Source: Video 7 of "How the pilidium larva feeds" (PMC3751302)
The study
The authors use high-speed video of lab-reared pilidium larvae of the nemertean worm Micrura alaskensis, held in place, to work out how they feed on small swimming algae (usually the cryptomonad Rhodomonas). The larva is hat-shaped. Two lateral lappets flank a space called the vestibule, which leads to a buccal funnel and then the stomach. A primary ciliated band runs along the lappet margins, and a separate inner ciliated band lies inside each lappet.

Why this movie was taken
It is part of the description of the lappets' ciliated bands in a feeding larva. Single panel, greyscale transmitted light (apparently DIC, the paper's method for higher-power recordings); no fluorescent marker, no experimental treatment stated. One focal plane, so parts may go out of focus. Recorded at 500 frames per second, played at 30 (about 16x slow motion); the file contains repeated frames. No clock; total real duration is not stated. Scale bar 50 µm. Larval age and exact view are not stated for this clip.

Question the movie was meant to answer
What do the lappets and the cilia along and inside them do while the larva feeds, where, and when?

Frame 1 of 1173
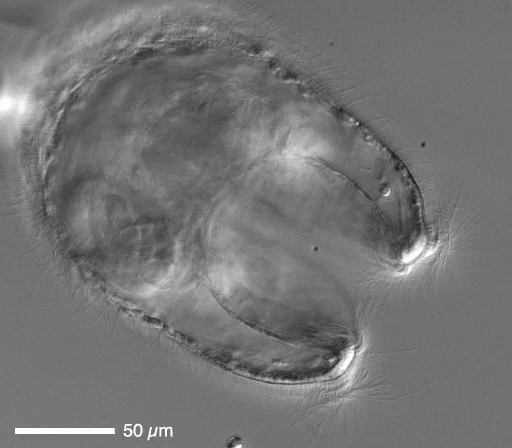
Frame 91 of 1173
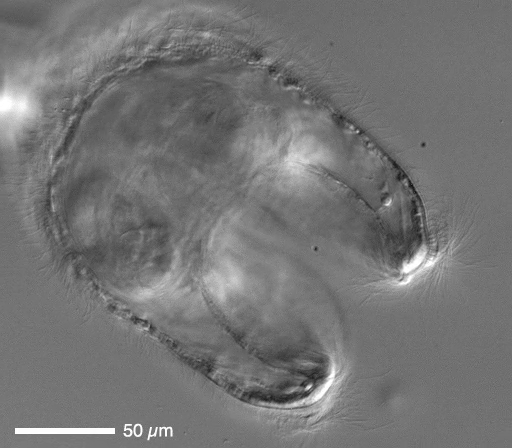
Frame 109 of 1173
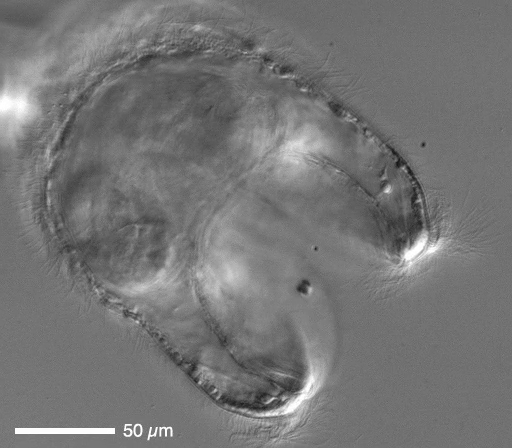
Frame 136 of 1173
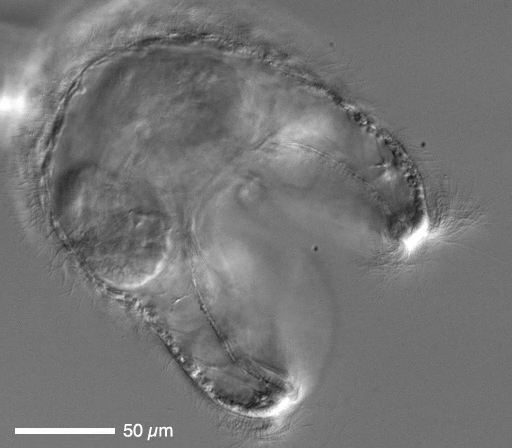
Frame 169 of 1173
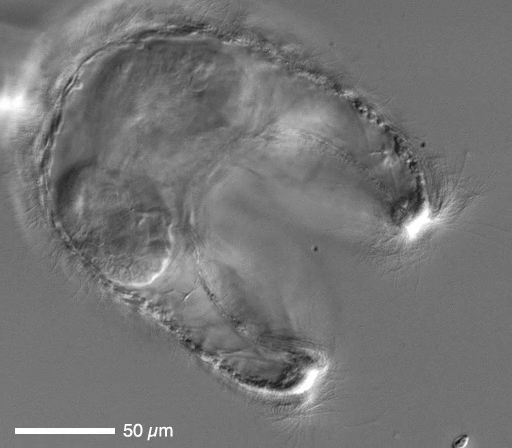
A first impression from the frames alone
The captured alga stays put during the first part of the lappet swing, then moves several times faster than the lappet. The frames show the first alga almost stationary in the image, about 25 µm from the margin, between frames 67 and 91. In that time the margin makes its first ~15 µm outward jump. Only afterwards does the alga travel inward, at 2 mm/s or slightly more if frames are unrepeated. The margin then moves at roughly 0.5 mm/s, no faster than before. At this size and speed viscosity dominates, so flow from an expanding chamber should follow wall speed without delay. Simple suction therefore predicts early movement and a smaller speed difference, unless the cell first had to come within reach of the inflow or was moving in depth. Inference: cilia may have held or deflected the cell and then thrown it inward, or a ciliary current focused at the rim may have supplied most of the speed.

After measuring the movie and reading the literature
Alga slows, turns as flap opens, speeds later
An alga about to be eaten by a worm larva drifts almost to a stop before the larva's flap swings open, turns inward within a few thousandths of a second of that fast opening, and later moves several times faster than the flap; the authors had already reported the pause and the speed of capture.

What cannot be settled comes first: no passive tracer was visible at the opening, and with one focal plane neither the full wall motion nor a cilium touching the cell can be seen. The order of events is measured; the cause of the speed is inferred.

A pilidium larva feeds by letting its ciliary current carry algae past the lappet edge and then snapping the lappet open. The first reader saw the alga stand still during the lappet's first jump, then shoot in, and suspected that cilia held and threw it.

Tracking changes the timing. The alga slows from about 0.9 to 0.1-0.2 mm/s by frame 77. The lappet creeps from frame 79 and swings fast from frame 84-85. The alga turns inward 2-6 ms after the fast onset, though 12-16 ms after the creep, and by frame 91 moves at 0.58 mm/s. Repeated frames do not explain it. The alga defocuses until frames 87-89 and then sharpens, so part of the stop is probably motion in depth. The speed gap is real: 2.5 mm/s at frames 105-107 against 0.3-0.4 mm/s for a rim that has already slowed.

Other captures are similar but not identical. Slowing clearly precedes the lappet in 3 of 4 events. The inward turn comes within 6 ms of the rim's fast onset in 3 of 4 events; in S8 clip 2 both cells take 10-14 ms, and one slows twice. In 5 of 5 cells peak speed comes after the rim's, by 10-44 ms, at 1.1-3.5 times its peak. The S5 track reproduces the paper's printed speeds.

Two uncaptured cells test the idea of holding. In S5 a cell by the other lappet sped up 2-3 frames after the swing began, so water responds at once; it then reversed and was carried off, which simple suction would not do. In the main movie a second alga slowed almost to a stop some 45-50 µm from the rim, without a fast swing, so slowing alone does not require a holding cilium. Each is one cell.

The paper reports the pause before lappet movement in at least eight recordings, plots it, gives capture speeds of 2-5 mm/s, and explains capture by redirected streams and suction. What is left as new is the rim's speed and the lag between peaks. The lag may come from the cell's approach to fast flow at the lip, from lappet motion outside the focal plane, or from cilia that keep beating at the entry. These data do not choose between them.

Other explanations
1. Cilia hold and then throw the cell (about 10%). For: the cell lies within reach of the long cilia (17-24 µm from the rim); late peak in 5 of 5 cells. Against: smooth rise over about 20 frames here; the second alga slowed almost to a stop about 45-50 µm away, around or beyond cilium reach, so slowing needs no contact (1 of 1, and in a different state, with the barricade up); the paper argues against direct handling. Contact untested.
2. Pure in-plane suction (about 10%). For: prompt turn in 3 of 4 events. Against: late peak with slow walls.
3. Ciliary current as a major part of the late speed (about 40%, compatible with the main explanation). For: cells reach 0.9-1.8 mm/s near the rim before any lappet motion (4 events); the paper says the primary band keeps beating at the entry zone. Against: 2.2-3.0 mm/s exceeds those pre-swing speeds in all events; flow not measured.
4. Out-of-plane lappet motion (about 40%, also compatible). For: lappet movements exceed the depth of field, as the paper says. Not testable here.
5. Repeated frames or splice (under 2%): excluded.
6. Apparent stop from motion in depth: partial contributor here. In S8 clip 1 the cell stays fairly sharp and still slows, so depth is not the general cause.
7. Ejectisome jump (under 3%): no abrupt step in the main track.

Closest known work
PMC3751302 (opened, the source paper, and the nearest known): same species, set-up and event; has the pause, its order before the lappet swing, and the capture speed. Left as new: only the rim speed, the cell-to-rim ratio and the 10-44 ms peak lag, in 5 cells of 4 events from 3 movies. Seen as titles and abstract openings only, not opened: PMC3483301 (copepod nauplii prey capture at low Reynolds number) and PMC7240303 (suction hydrodynamics in fish larvae), different animals and mechanisms. Actinotroch hood suction is known to me only as cited in the source paper. Five searches showed no later study of capture flow in pilidia.

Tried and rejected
Passive tracers near the opening: none found. The fixed speck near (316,266) is stationary dirt and served as a tracking null (at most about 0.1 µm from its mean until f99); after f109 that tracker jumped to the alga and is discarded. The upper-rim step at f119-121 coincides with a keyframe or tracker slip and is not used. Veil-edge line profiles were unreliable and are not used. S8 duplicate frames (106-120, 246-260) lie at annotation freezes outside the events. My first draft gave pre-swing cell speeds up to 2.5 mm/s; the tracks give at most 1.8. It also gave the S8b rim as 0.4 mm/s at the cell's peak; it is about 0.2. It left out S8b cell 1. All three are corrected here.

